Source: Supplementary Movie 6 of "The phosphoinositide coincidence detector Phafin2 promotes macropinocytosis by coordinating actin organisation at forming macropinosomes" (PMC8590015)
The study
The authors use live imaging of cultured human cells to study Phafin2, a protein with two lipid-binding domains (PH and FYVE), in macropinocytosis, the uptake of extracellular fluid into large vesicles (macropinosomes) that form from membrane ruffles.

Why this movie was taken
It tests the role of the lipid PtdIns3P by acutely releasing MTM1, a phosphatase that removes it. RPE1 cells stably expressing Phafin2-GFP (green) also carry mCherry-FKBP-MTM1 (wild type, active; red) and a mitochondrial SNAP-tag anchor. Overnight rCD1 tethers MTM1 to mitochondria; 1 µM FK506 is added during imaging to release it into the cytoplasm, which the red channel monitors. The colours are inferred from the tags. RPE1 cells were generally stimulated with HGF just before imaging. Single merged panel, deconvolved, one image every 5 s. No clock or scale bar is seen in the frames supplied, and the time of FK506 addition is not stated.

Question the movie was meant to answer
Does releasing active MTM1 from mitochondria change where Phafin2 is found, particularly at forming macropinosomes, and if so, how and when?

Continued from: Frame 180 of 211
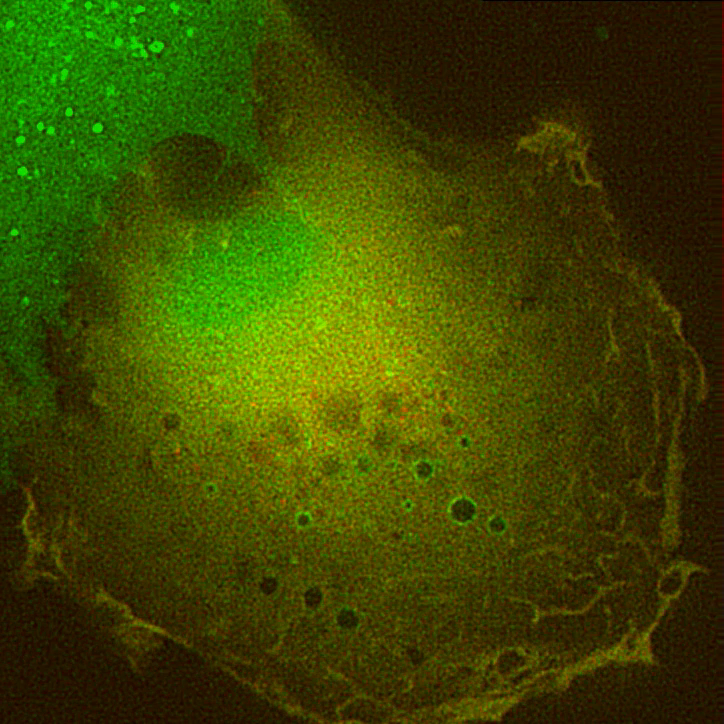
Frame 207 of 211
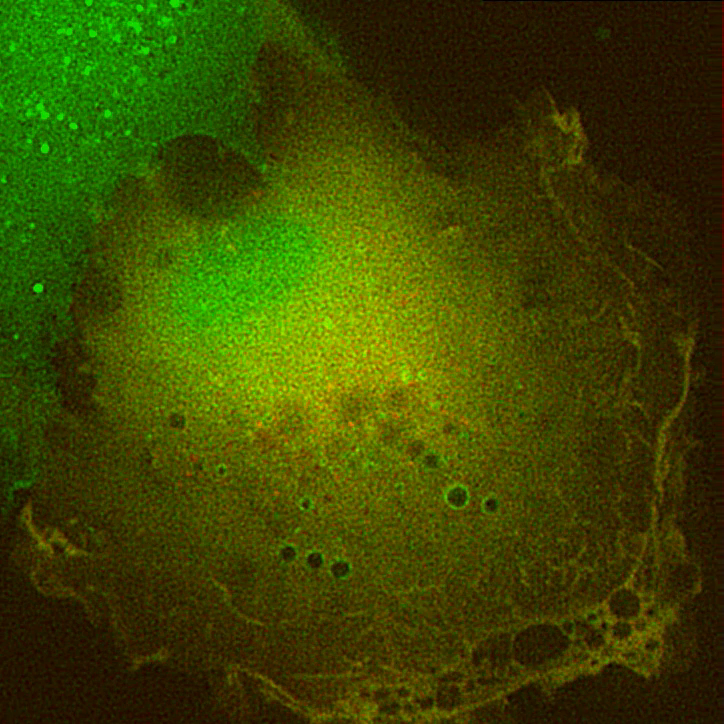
The cell keeps macropinosomes coming in while MTM1 stays cytoplasmic, and Phafin2 follows different courses on different ones. The three vacuoles from the earlier ruffle travel inward for over two minutes, shrink by about a quarter in diameter and draw together without fusing, which strengthens the case that they are sealed. Their Phafin2 rims rise slowly, first on the one nearest the margin and only in the last minute on the other two, and stay well below that of the large ringed vacuole. Coating is therefore slow but not abolished, as low residual PtdIns3P would explain; this cell offers no same-age vacuoles without free MTM1 to measure the delay against.

The large vacuole shrinks as its continuous ring grows brighter, but the smaller one inward of it, the fused vacuole, loses most of its coat from about halfway through. MTM1 may have gained on Vps34 there, though it also blurs.

A corner of the margin fills with tightly packed pockets in the last minute or so, so ruffling continues with MTM1 free. Their walls are no richer in Phafin2 relative to MTM1 than the cytoplasm is, again fitting squeezed cytoplasm or folds, and sealing remains unproven.

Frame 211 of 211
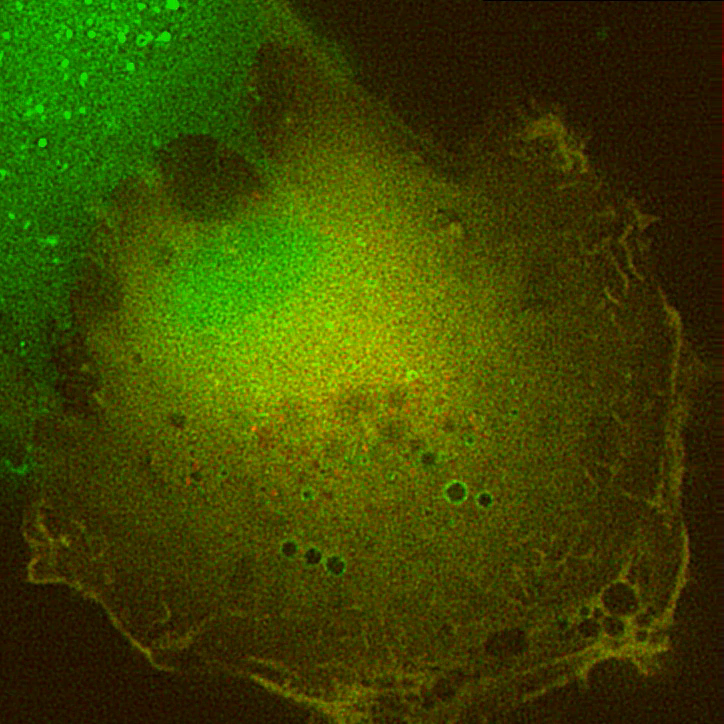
The cell goes on remodelling its margin in these last 20 seconds with MTM1 still cytoplasmic. The largest dark pocket in the packed corner shrinks within about 10 seconds to a faint patch, too fast for ordinary maturation. It was probably an open fold, or a compartment that collapsed or left the section. The round pocket beside it holds its shape, but its sealing is unproven. A few of the smallest pockets at the cluster's inner edge have rims that look richer in Phafin2 than in MTM1, so squeezed cytoplasm may not explain them all; early Phafin2 recruitment is possible.

Phafin2 keeps its continuous ring on the large inner vacuole and weak rims on the small one beside it and the three sealed vacuoles. Across the movie, deep vacuoles lost their coats soon after release, as expected if PtdIns3P held Phafin2 there. Persisting and newly gained coats show that loss was incomplete, whether through residual PtdIns3P or another lipid contact.

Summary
This RPE1 cell takes up fluid as ruffles fold and seal into macropinosomes, which move inward, fuse and normally acquire PtdIns3P, a lipid Phafin2 binds. For the first four minutes (frames 1–51) MTM1 stays on mitochondria, while Phafin2 coats many vesicles and deep vacuoles, some of which fuse and gain coats. The FK506 card fills frames 52–61 but hides probably under half a minute of cell time, so file times after it run late. Counting from frame 62, the first view after the card, MTM1 leaves peripheral mitochondria within 10–20 seconds, is near its final peripheral level by 50 seconds (frame 72), and the last perinuclear clumps fade within another minute or so. Brightly ringed area falls by about two thirds over those same 50 seconds, and deep vacuoles are nearly bare by about five minutes (frame 126). A few macropinosomes formed before release differ: two fuse (frames 86–89) into a vacuole that keeps a bright ring for minutes, then loses most of it; another loses its ring and regains it. Three vacuoles formed long after release (frames 157–164) show no clear early coat and gain only weak to moderate rims more than two minutes later. The movie ends about 12.5 minutes after frame 62.

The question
Largely answered. Releasing active MTM1 is followed within tens of seconds by Phafin2 loss from most established vesicles (frames 62–72). Bleaching and FK506 do not explain it: endosomes in the MTM1-free neighbour stay bright, and in the paper's companion movie with catalytically dead MTM1 (Supplementary Movie 7), the enzyme also becomes cytoplasmic but Phafin2 rings persist and bright new ones form near the margin. PtdIns3P therefore holds most Phafin2 on these membranes. At forming macropinosomes, ruffles and packed pocket walls carry no more Phafin2 relative to free MTM1 than the cytoplasm does, so their brightness is thick cytoplasm, and the three later vacuoles lack the coat that Phafin2 elsewhere forms just after scission [PMC8325962]. This supports loss from forming macropinosomes too, from one cell and few events; fission was never resolved. Loss is not total: some vacuoles made before release keep or regain coats, and late ones are coated slowly.

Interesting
1. Vacuoles sharing one cytoplasm keep or lose Phafin2 independently, and the strongly ringed ones that could be traced were made before MTM1 was free. Residual PtdIns3P, with Vps34 locally outpacing MTM1, is more likely than PH-domain binding alone, because the FYVE domain is needed at both stages of recruitment and the PH domain only early [PMC9324892]. I am fairly sure of the variation, not its cause. A Vps34 inhibitor added after release, with a PtdIns3P probe, would test it.

2. Fusion may become rarer. At least four fusions occur in the four minutes before release (around frames 10, 15, 40 and 46) and one clear one soon after (87), whereas the three late vacuoles travel close together for over two minutes without fusing. PtdIns3P depletion might limit fusion by reducing effectors such as EEA1, but ringed vesicles are also fewer. Fusion rates could be counted in many cells with active or dead MTM1, alongside labelled EEA1 and Rab5.

3. MTM1 leaves peripheral mitochondria before the perinuclear mass, which takes about 40 seconds to lose half of its excess. Dense mitochondria may favour rebinding to rCD1, or carry more tether than FK506 quickly competes for. I am fairly sure of the order, though focus shifted. Three-dimensional imaging with labelled SNAP anchor and varied FK506 doses would test this.

